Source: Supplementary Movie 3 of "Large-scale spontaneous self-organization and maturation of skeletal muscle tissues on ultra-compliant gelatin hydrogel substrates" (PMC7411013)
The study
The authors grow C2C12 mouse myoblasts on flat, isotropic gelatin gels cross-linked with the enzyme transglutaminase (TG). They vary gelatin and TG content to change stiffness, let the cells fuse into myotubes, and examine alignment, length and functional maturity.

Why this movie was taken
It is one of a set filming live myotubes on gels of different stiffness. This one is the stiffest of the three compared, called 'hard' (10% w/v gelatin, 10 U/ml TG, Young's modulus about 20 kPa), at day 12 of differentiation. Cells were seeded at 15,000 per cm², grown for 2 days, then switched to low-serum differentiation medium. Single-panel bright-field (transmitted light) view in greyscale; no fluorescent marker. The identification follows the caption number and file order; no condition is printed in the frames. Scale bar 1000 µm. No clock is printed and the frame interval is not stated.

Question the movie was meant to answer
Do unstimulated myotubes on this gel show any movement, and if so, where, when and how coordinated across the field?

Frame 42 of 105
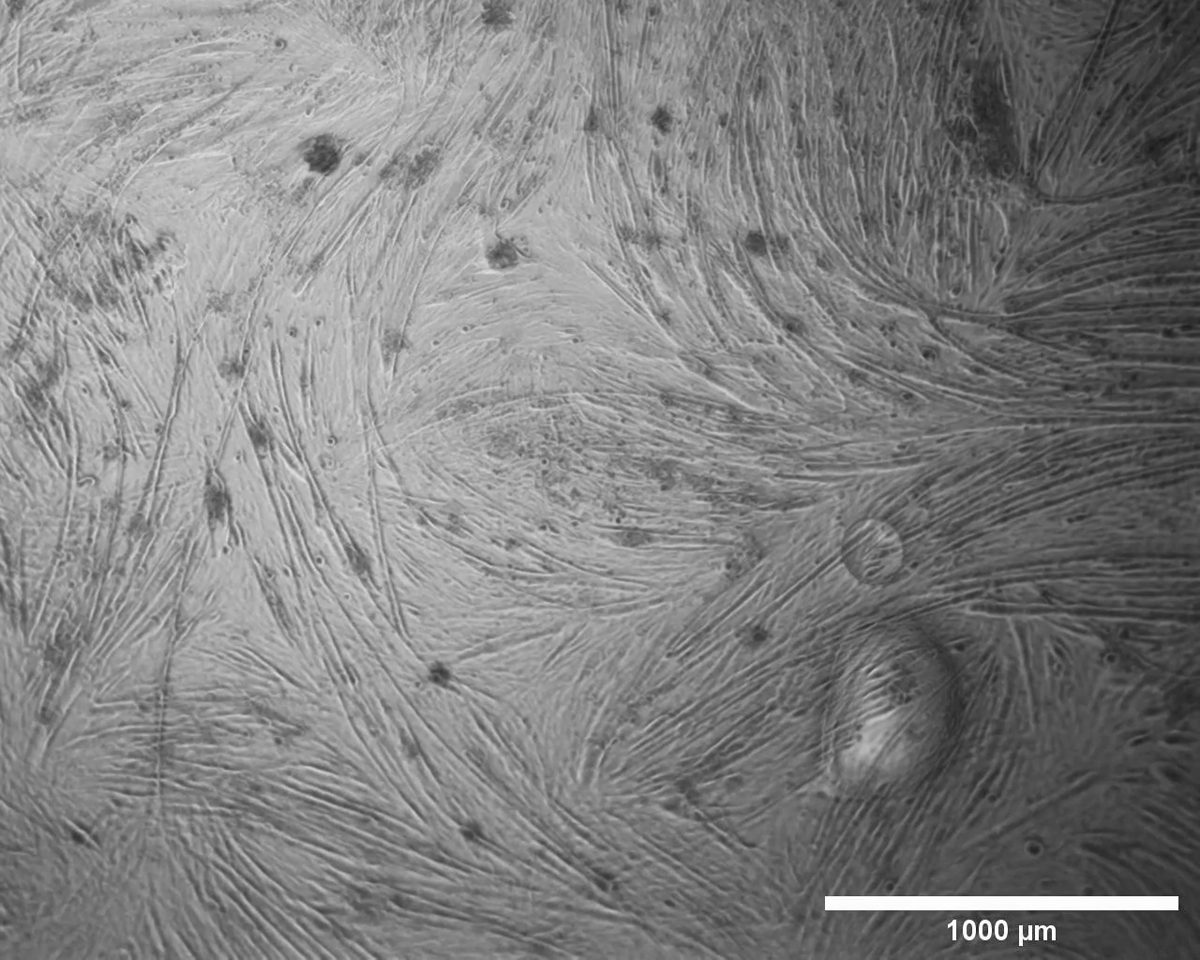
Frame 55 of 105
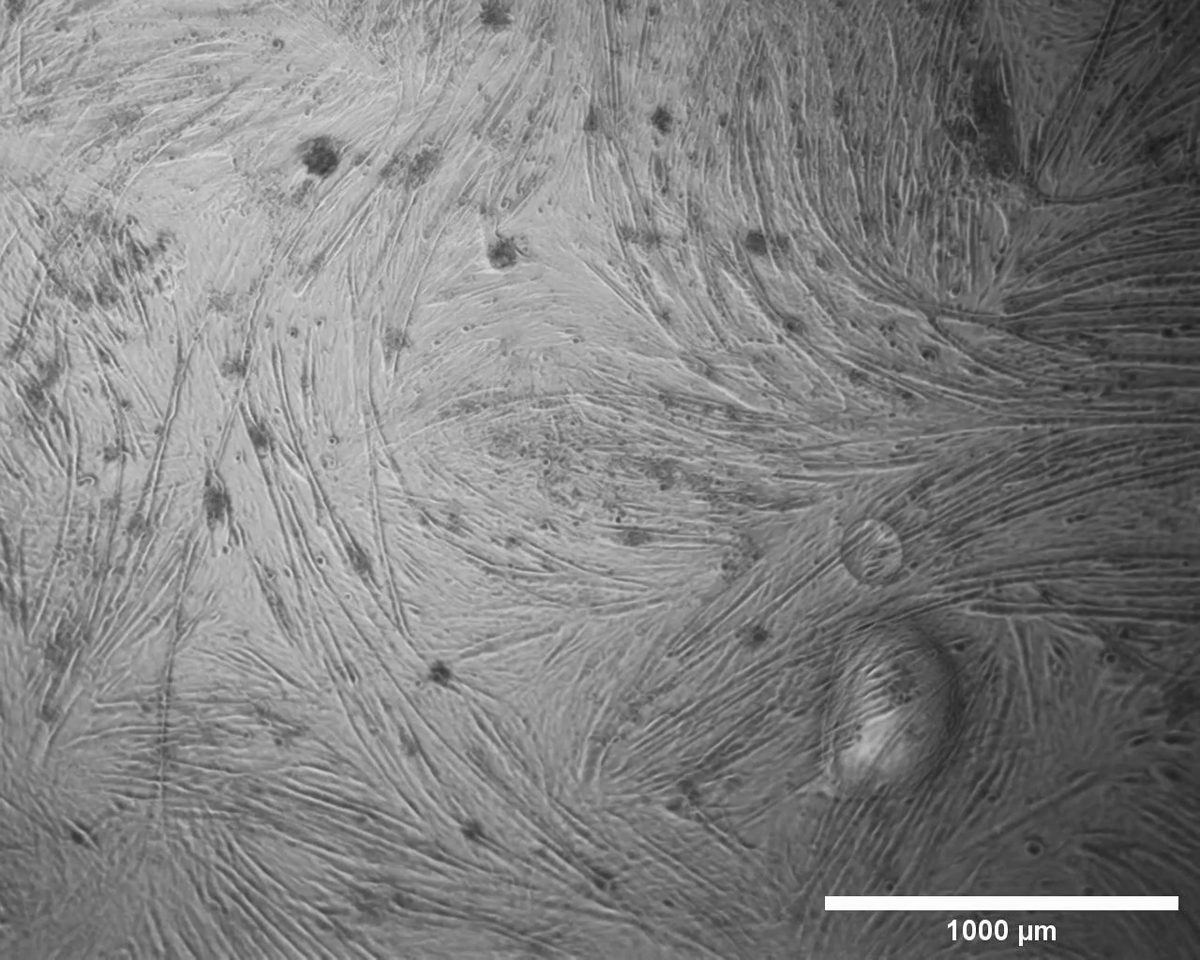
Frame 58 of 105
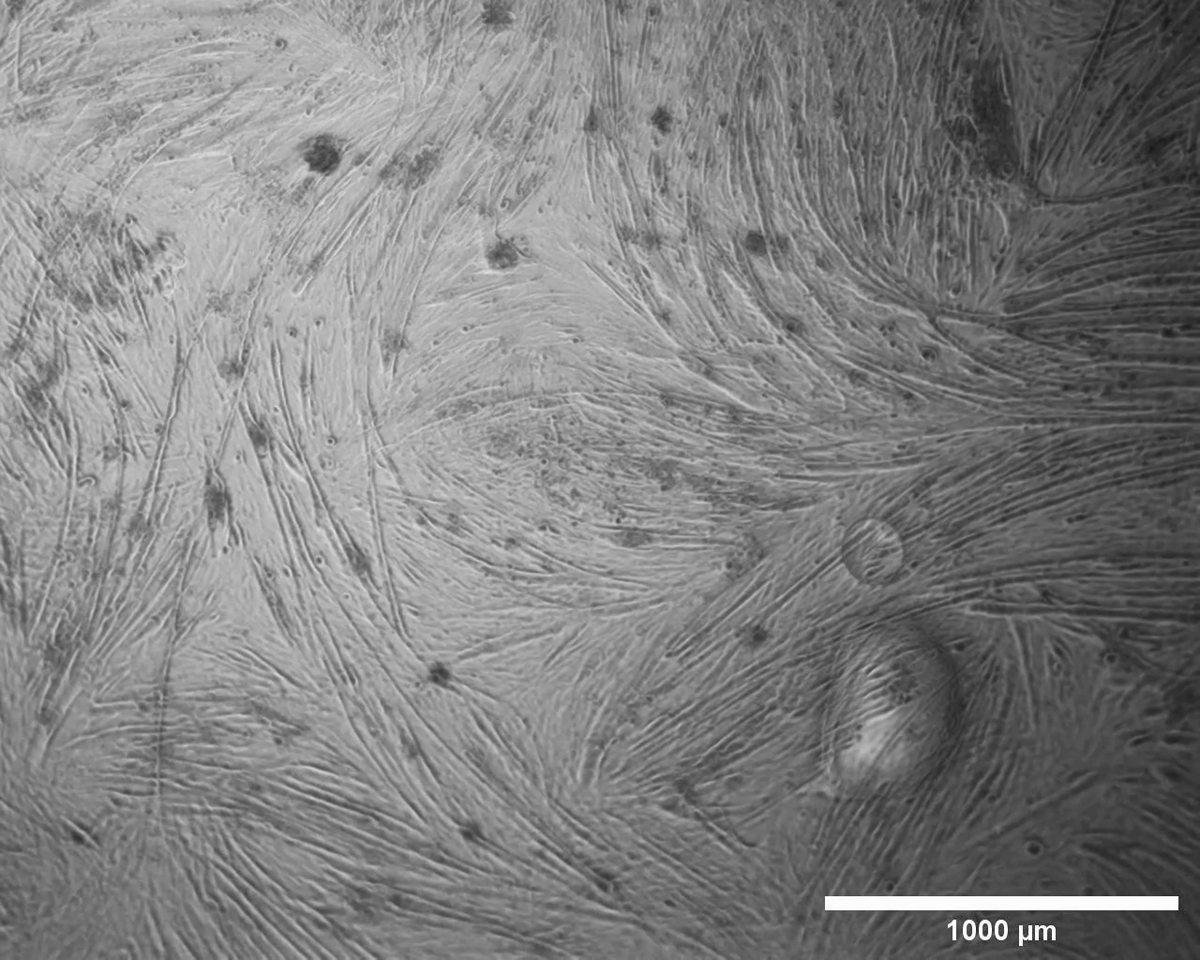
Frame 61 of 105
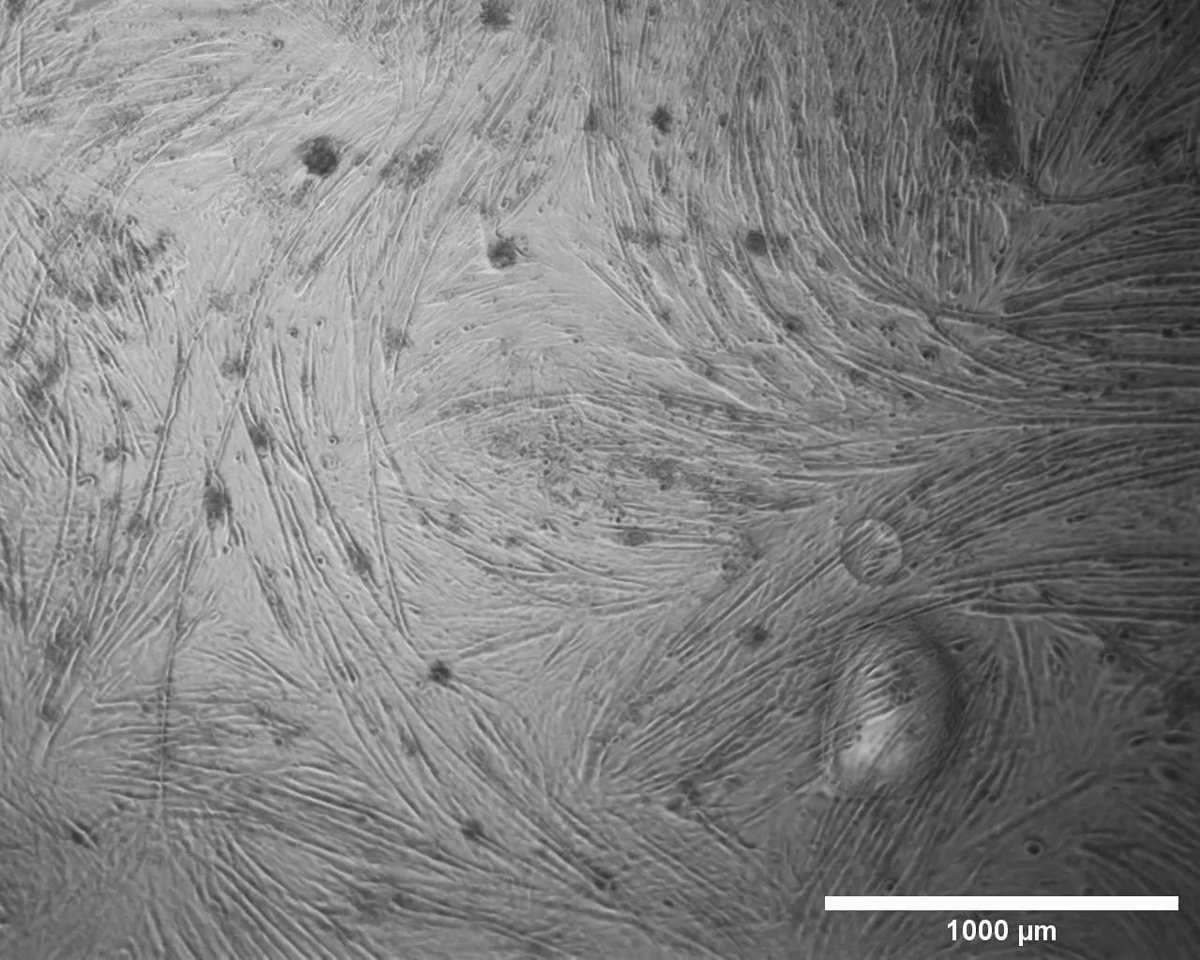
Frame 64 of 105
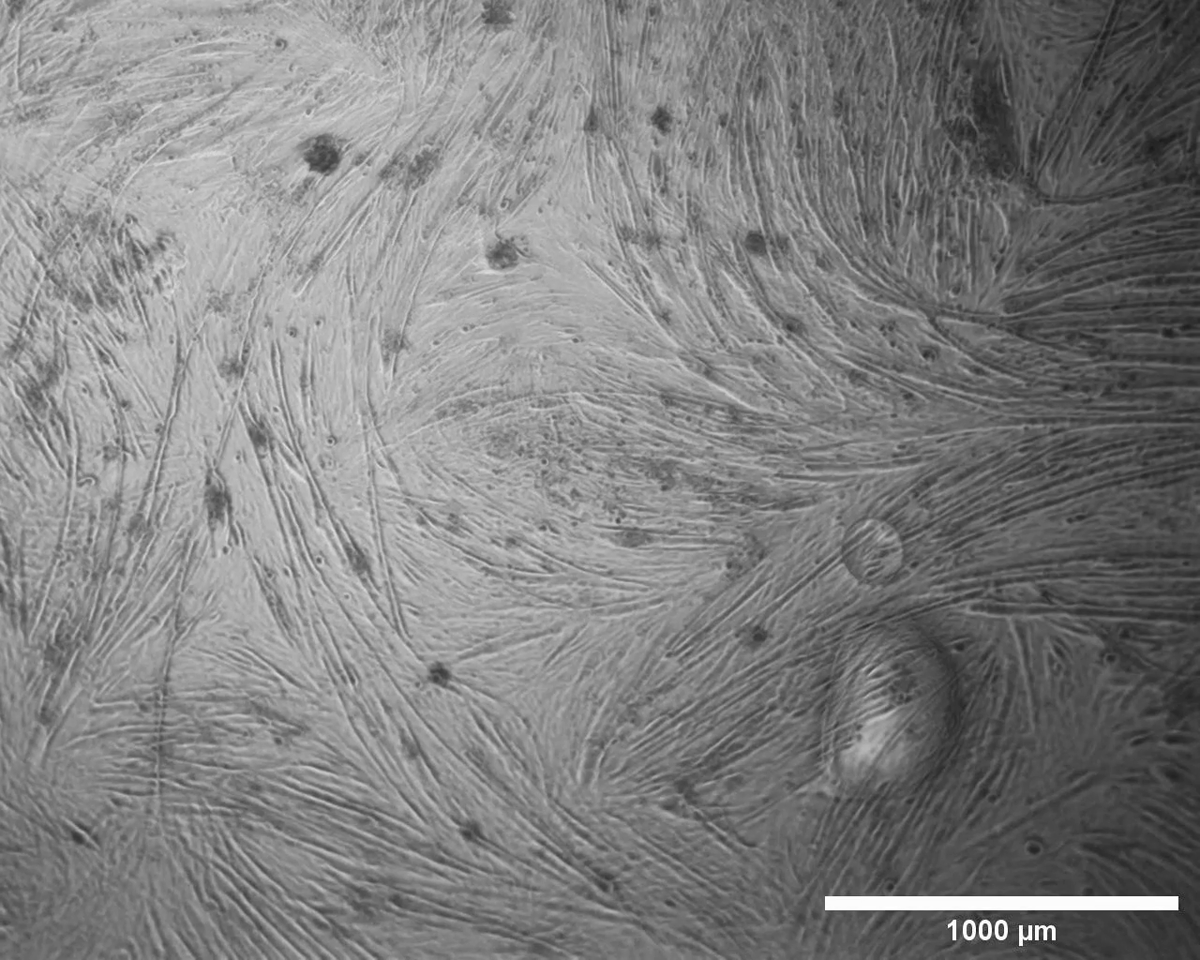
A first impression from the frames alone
The far tract follows most beats late but drops some out, like a conduction block. Seen in frames: the tract is first tugged about 1 µm toward the swirl, then moves about 3 µm the other way up to one frame later. It fails to make this second movement after the beats at frames 43-44 and 80, although the swirl shortens fully. Swirl-to-swirl interval alone does not predict failure: the tract follows at frames 66 and 69 after beats at 65 and 68, also three frames apart. Before the miss at frame 44, the tract was still displaced by over 2 µm at frame 42, so its own recovery time was shorter. The tug at frame 44 occurred without a follow-up, so being pulled was not sufficient to trigger the tract in that beat. Inference: a weakly coupled follower group whose response depends on time since its own last activation. Frames cannot show whether the link is electrical, chemical or mechanical.

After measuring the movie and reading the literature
One muscle bundle sometimes skips its neighbours' beat
In one film of cultured muscle fibres twitching on their own, a thin bundle contracted just after its neighbours on 23 of 25 beats and skipped two beats entirely; one skip followed an unusually early beat and the other had no timing explanation.

What is untested comes first. This is bright field, so nothing here measures excitation, and no paced or drug-treated movie exists. The claim covers one bundle, in one movie, over 25 beats.

Much of the field twitches together. I tracked displacement in every frame and fitted a common pulse to the central swirl, giving 25 beats with sub-frame onsets. A strip of fibres at upper right is first drawn slightly toward the swirl, then moves 2.3-3.8 µm the other way about 0.7 frame behind. It did so on 23 of 25 beats. On the beats at frames 44 and 80 it stayed at its resting level while the swirl shortened fully. A second tracking method agrees. The first reader's observation therefore stands.

The strip appears to contract itself. Shortening within it is present on all 23 followed beats and absent on both misses. Motion of the swirl, of the whole field outside the strip, or of the right edge each predicts a follow at both misses, wrongly. A driver outside the image is less likely but possible.

The first reader's mechanism holds for one miss of two. The beat at 80 came 1.7 frames after the previous one, by far the shortest interval, so incomplete recovery is plausible. The beat at 44 came after 3.4 frames, and the strip had 3.28 frames of recovery; yet it followed two other beats after 3.15 and 3.23 frames, when it was less relaxed. That miss is unexplained by timing. A hint of longer delay after short intervals (p about 0.04, n=13) is confounded with frame phase.

Several results limit the finding. At frame 81, 18 of 111 abnormal sites lie outside the strip. Lower-left groups vary from beat to beat as strongly, with a second late movement on some beats only, so the strip is not the only variable group. The other movies gave no verified case, but one screen found 1 of the 2 known misses and the other found none, so absence is not shown. The medium gel has largely independent groups side by side, which keeps a phase-locked pacemaker alive as a rival.

The paper says only that hard-gel contractions look less concerted, without analysis; Figures 2-4 and the supplement text show nothing on this. Recordings in rat myotube cultures already show coupling and infer spikes that fail to excite a neighbour. What remains new is a visible bundle skipping whole beats: a new case of a known kind. Voltage or calcium imaging of the strip during pacing at shortening intervals would decide the mechanism.

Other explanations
1. Passive recoil or towing by visible tissue (about 4%). Against: four kinds of prediction from motion elsewhere fail at both misses; local shortening appears and disappears with the follow. For: the same predictors fit followed beats well (R2 0.89-0.94), so in normal beats alone passive motion could not be told from active.
2. Towing by a skipping group outside the field (about 8%). For: the strip ends near the edge. Against: displacement peaks at about x1130 and is near zero by x1176; the right edge predicts a follow at both misses.
3. Independent pacemaker that phase-locks (about 10%). For: movie 2 has independent groups side by side. Against: swirl intervals of 1.7-6.0 frames with near-fixed delay and no free-running beat in 25 intervals.
4. Artefact (<2%). Against: two methods, static patch flat, no duplicate frames, jolt at 31 separate.
5. Excited without contracting (calcium release or excitation-contraction failure): open; bright field cannot separate it from conduction failure.
6. Stretch triggering: at 44 a tug occurred without a follow, so a tug of that size was not sufficient (1 beat); a threshold is not excluded.
7. General beat-to-beat variability of recruitment, seen also at lower left: not excluded, and it makes the strip one of several variable groups.

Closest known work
Nearest: PMC5095645 (opened), electrode recordings in rat myotube cultures: near-synchronous and propagating potentials between myotubes, and subthreshold potentials read as a neighbour's spike failing to reach threshold or failing at a branch. Same: coupled myotubes without nerves in which recruitment can fail. Left as new: a visible bundle about 1 mm long skipping whole contractions (2 of 25) in C2C12.
PMC6190753 (opened): mouse primary myotubes on a dense array; islands merge into culture-wide synchronous spikes, direction varies. No missed bundle in the passages read.
PMC6555731 (opened): C2C12 on gelatin, spontaneous contraction filmed; no coordination analysis in the passages read.
PMC10427763 (not opened; abstract): optogenetic pacing with particle image velocimetry.
PMC7411013: source.

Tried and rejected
- Recovery time as the sole rule: came out against the miss at 44.
- Passive prediction from swirl, outside field, left field, right edge: all fail at both misses.
- Progressive delay before a miss: latencies rise slightly before 44, confounded with frame phase.
- 'The rest of the field is quite normal at both misses': narrowed, since frame 81 has 18 abnormal sites outside the strip.
- Screen of other movies as proof of absence: rejected, since it failed its positive control.
- Checks returned no results; part of a check crashed and was rerun as a check.
- No speed or refractory period in real time: frame interval unknown. Lower-left alternation not pursued.

